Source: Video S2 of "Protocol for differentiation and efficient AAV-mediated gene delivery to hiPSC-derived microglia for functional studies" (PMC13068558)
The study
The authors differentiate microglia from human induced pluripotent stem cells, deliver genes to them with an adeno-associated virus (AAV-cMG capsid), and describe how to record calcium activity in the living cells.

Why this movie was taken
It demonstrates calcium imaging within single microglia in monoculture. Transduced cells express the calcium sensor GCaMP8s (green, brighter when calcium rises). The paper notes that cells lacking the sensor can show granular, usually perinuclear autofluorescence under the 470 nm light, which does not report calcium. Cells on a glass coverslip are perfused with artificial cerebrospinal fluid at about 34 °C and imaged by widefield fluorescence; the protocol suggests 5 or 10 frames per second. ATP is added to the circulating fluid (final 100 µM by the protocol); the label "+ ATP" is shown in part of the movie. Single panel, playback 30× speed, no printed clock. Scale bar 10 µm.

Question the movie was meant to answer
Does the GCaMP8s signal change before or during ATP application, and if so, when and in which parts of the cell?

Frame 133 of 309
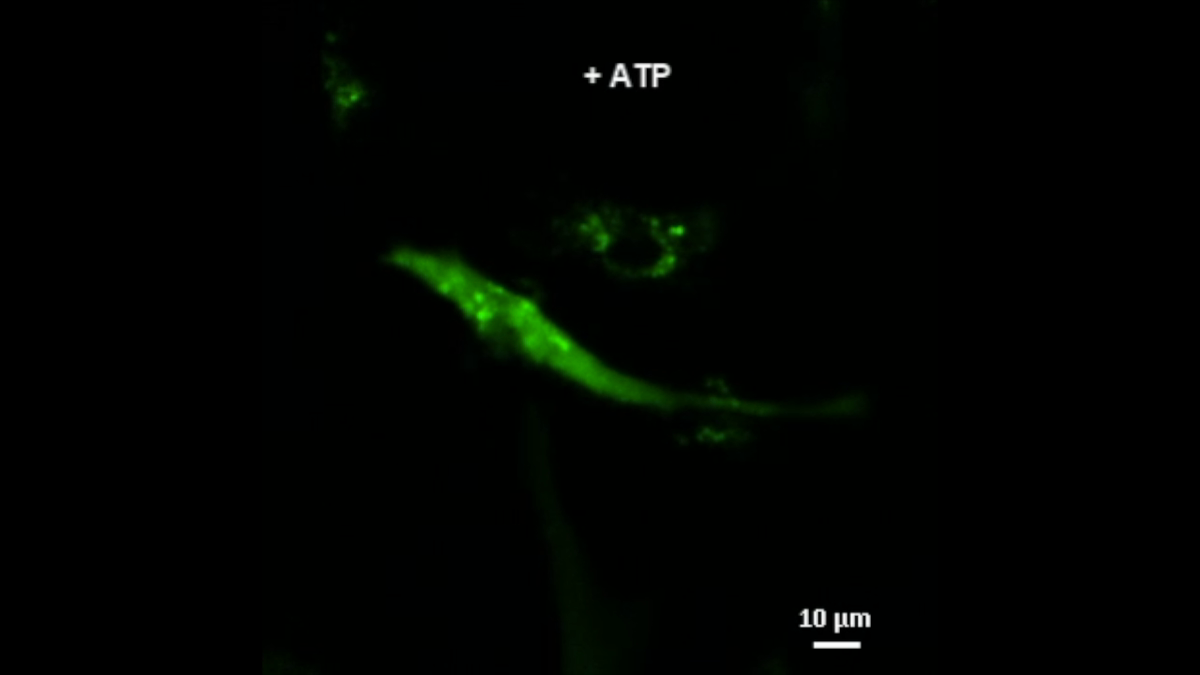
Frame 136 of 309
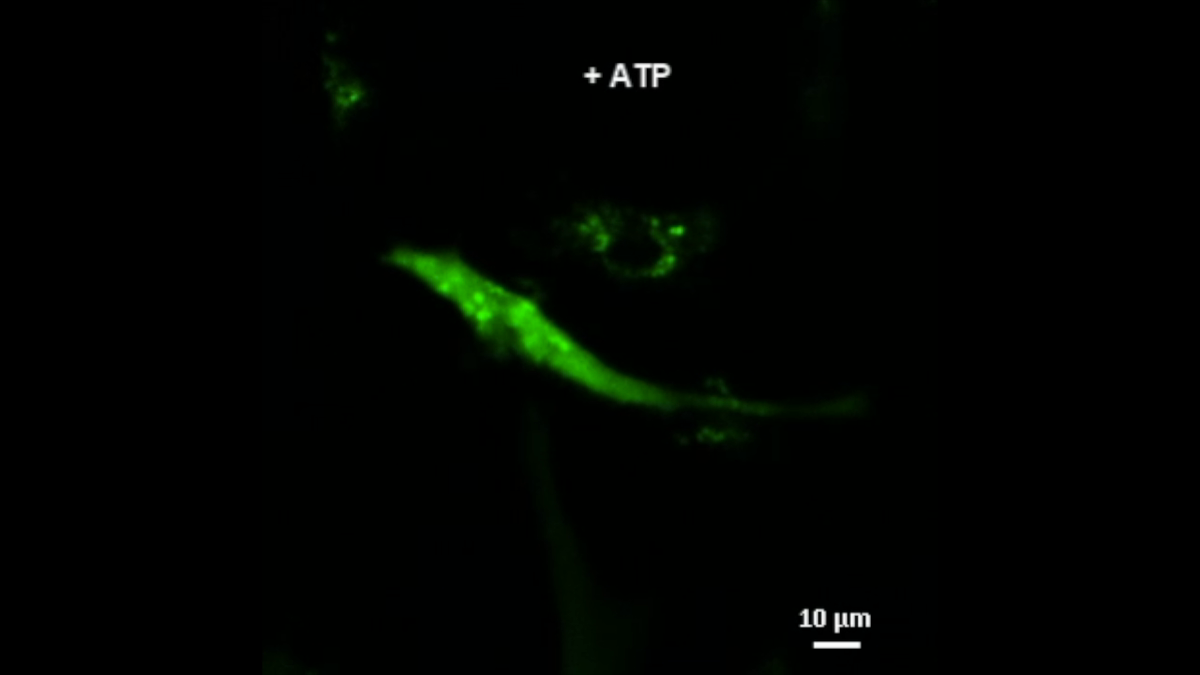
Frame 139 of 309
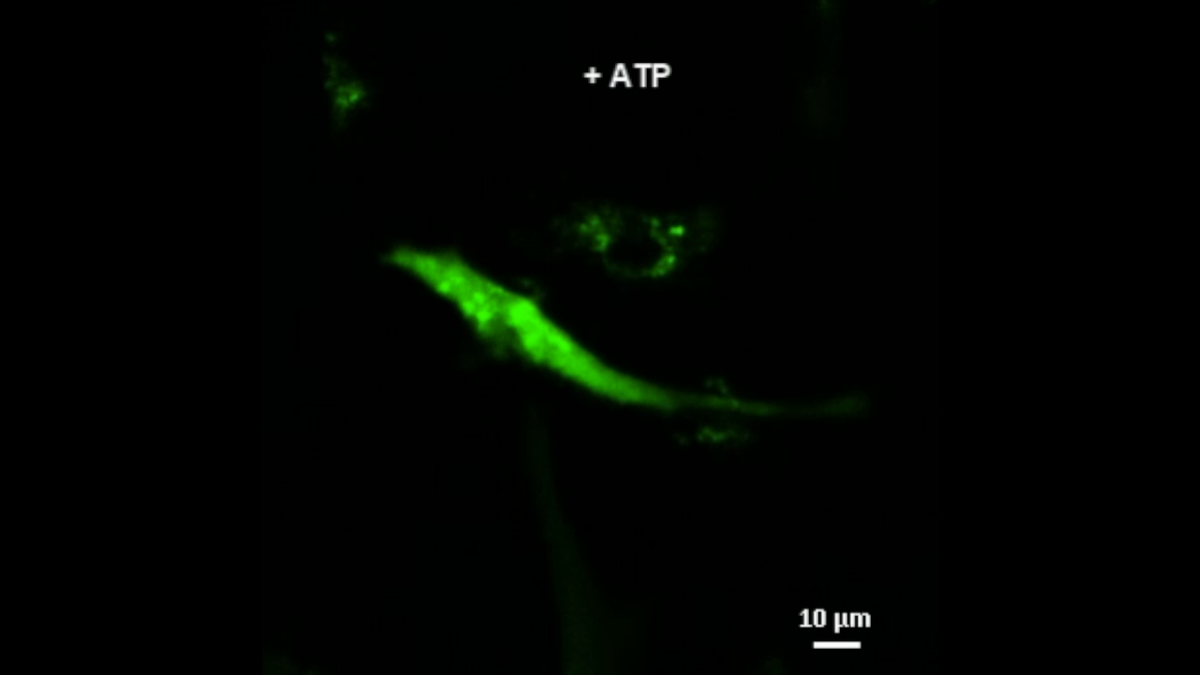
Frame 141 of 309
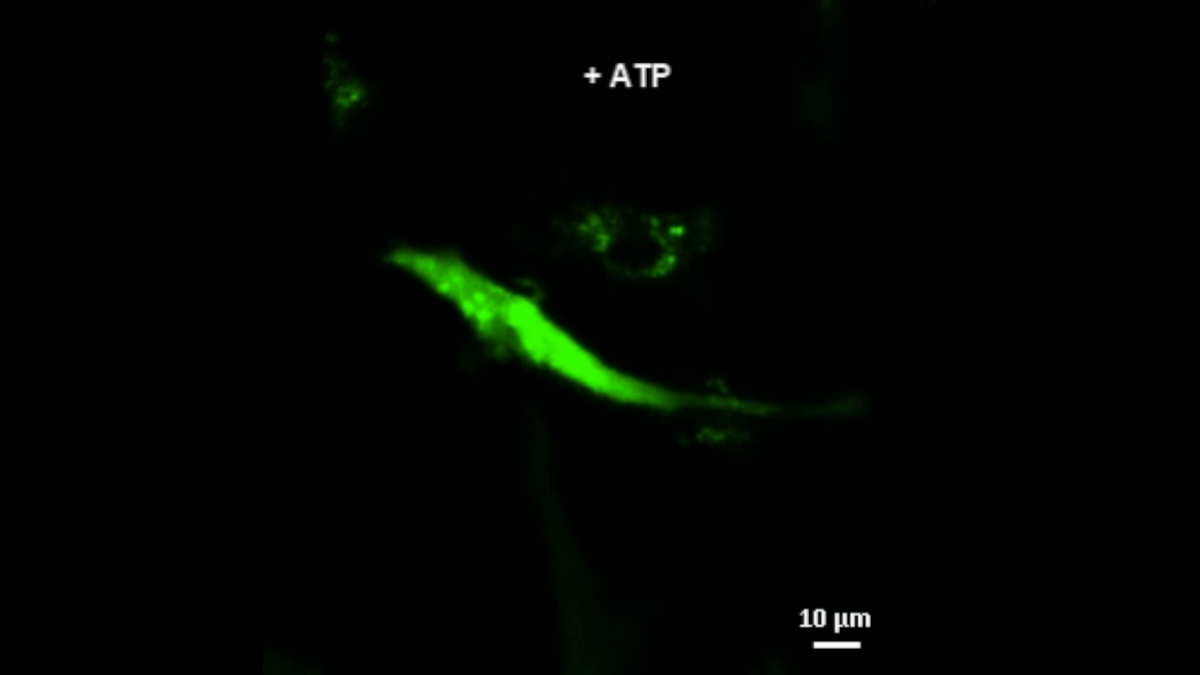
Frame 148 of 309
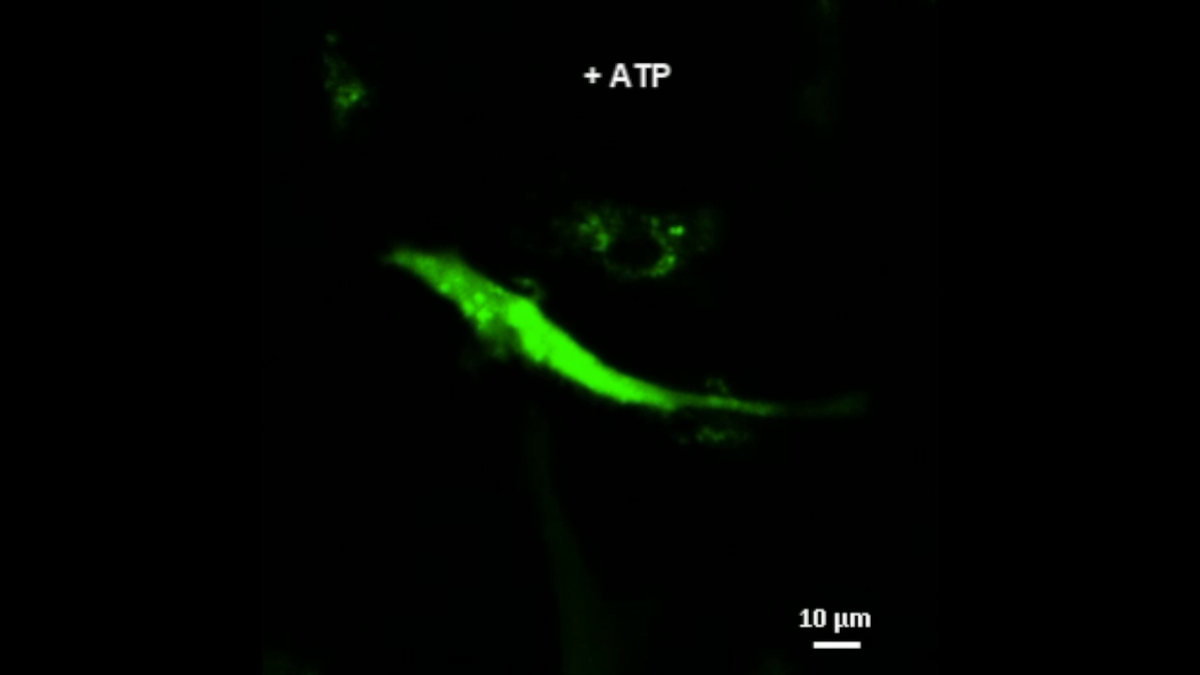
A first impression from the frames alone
Bath ATP evokes a one-way, probably slow, calcium wave along a single microglia instead of a synchronous rise. By the notes, half-rise moves in order: granule-rich end from about frame 131, thick middle about 140, root 143, near process 145-148 and tip 157. That is about 109 µm in about 25 frames. The signal still roughly doubles or triples along most of the cell, so the front hardly weakens with distance. Bath ATP should reach the whole membrane almost together, so an ordered front needs a preferred starting site and a relay, or a slow spread of messenger. The movie prints no clock. If the file plays at 10-30 frames per second, 30x playback gives 1-3 s per frame and a speed of roughly 1.5-4.4 µm/s. Classical store-release waves often run at tens of µm/s. Candidate explanations are a weakly excitable IP3-receptor relay, IP3 diffusing out of the body into the process, receptor sensitivity graded along the cell, or an ATP front sweeping past it. Display saturation in the thick middle makes its half-rise uncertain.

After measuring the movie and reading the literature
ATP triggers a travelling calcium wave in microglia
In one human stem-cell-derived microglia given ATP, calcium rose first in one end and the cell body and then travelled to the far tip over about 11 seconds at roughly 10 micrometres per second, which the source paper already presents as signal propagation within the cell.

First, what cannot be shown: this is one event in one cell, and no blocker, calcium-free or flow-reversal test exists here. Cause and mechanism are untested.

The observation itself holds. After ATP the half-rise passes from the tapered end (frame 132) through the body (137-140) and process (144-148) to the tip (156-157), over 111 µm. Pixels that never clip show the same order; neighbouring autofluorescent granules do not rise and drift is negligible. The later decay has no end-to-end travel, although both ends fall before the middle.

Two parts of the interpretation fail. The wave is not unusually slow. Figure 9D shows the same cell in seconds, and matching eight events by eye gives 0.483 s per frame, so about 10 µm/s overall: 11 in the outer body, 6.5 in the near process, 5 near the tip. An IP3-receptor model gives 6.6-9.0 µm/s. And the start is not cleanly at the tapered end: the first 40 µm crosses 20% of its rise within about 0.6 s, and the body leaves baseline slightly before the tapered end. The clear front begins near 45 µm, where two thresholds agree.

A relayed store-release wave is my first choice, at about even odds. The check lowered it. A front at one constant speed fits badly; one that changes speed at about 78 µm fits best, but diffusion from a source in the body fits almost as well, with an apparent coefficient of 170-210 µm²/s under one common formula and a start time that matches the body's rise. Timing alone cannot separate the two. The tip's response also gives no support for special amplification: it is no larger than the tip's own transient before ATP.

The second movie does not cleanly repeat it. One of three measured cells responds clearly, gradually, with a loose order along its length that starts partway along the cell.

The source paper already reports the finding. Figure 9 is titled as propagation after ATP and plots soma, process and tip in turn; the video title says the same. Figures 6, 7, 8 and 10 were also opened and add no within-cell timing. What is left is an approximate speed, the slowing along the process, and the early tapered end, which has no ROI in the figure. Directed calcium events in microglia have also been quantified in vivo. The finding is real, already published, and its claimed slowness was a clock error.

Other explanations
1. Messenger (for example IP3) diffusing from the body and triggering local release (about 33%, raised after the check). For: squared-distance law from a source at 20-30 µm has BIC about -99, nearly the best; apparent D 170-210 µm²/s if x²=4Dt, source start frame 134-138, when the body is rising. Against: nothing decisive; D depends on the formula chosen (336-423 with 2Dt), and published IP3 diffusion values differ widely (recalled, not checked).
2. Uneven receptor sensitivity while ATP climbs, a phase wave (about 11%). For: near-joint onset in the first 40 µm. Against: orderly front over the outer 66 µm.
3. ATP front sweeping past (about 3%). At 1-3 mL/min fluid should pass 110 µm in under a second (inference). Figure 7 shows inflow and outflow but not the cell's orientation, so not testable.
4. Clipping, drift, focus or light change (under 1%): checks.

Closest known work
Nearest: PMC13068558 (opened): same cell, same event, same soma-process-tip order. Left over: approximate speed, slowing in the process, early tapered end; all from one cell.
PMC12772526 (opened in passages): in vivo mouse microglial calcium events, mostly local; propagating ones have direction and measured speed. Differs: in vivo, event statistics. No speed value seen in the passages read.
PMC5553643 (opened in passages): BV-2 cells; a touch-evoked rise spreads through the cell, intercellular wave 10.43 µm/s. Differs: focal stimulus, between cells.
PMC4300085 (opened in passages): IP3-receptor model, 6.6-9.0 µm/s; not microglia.
PMC8906810 (opened in passages): iPSC-microglia purinergic IP3-mediated store release; no subcellular wave in the passages read.
PMC4424843 (opened in passages): mouse cortical microglia, soma and process transients and synchronised waves across cells.

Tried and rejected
Clipping as cause of the order (rejected). Drift or light change (rejected). Unusually slow wave (rejected). One-way start at the tapered end (not supported). Constant-speed front (rejected, BIC -43.7 against -102.8 and -99). Relay against diffusion (undecided). Repeat in mmc1 (loose order only). First 20% fit in the process (threshold error, redone).

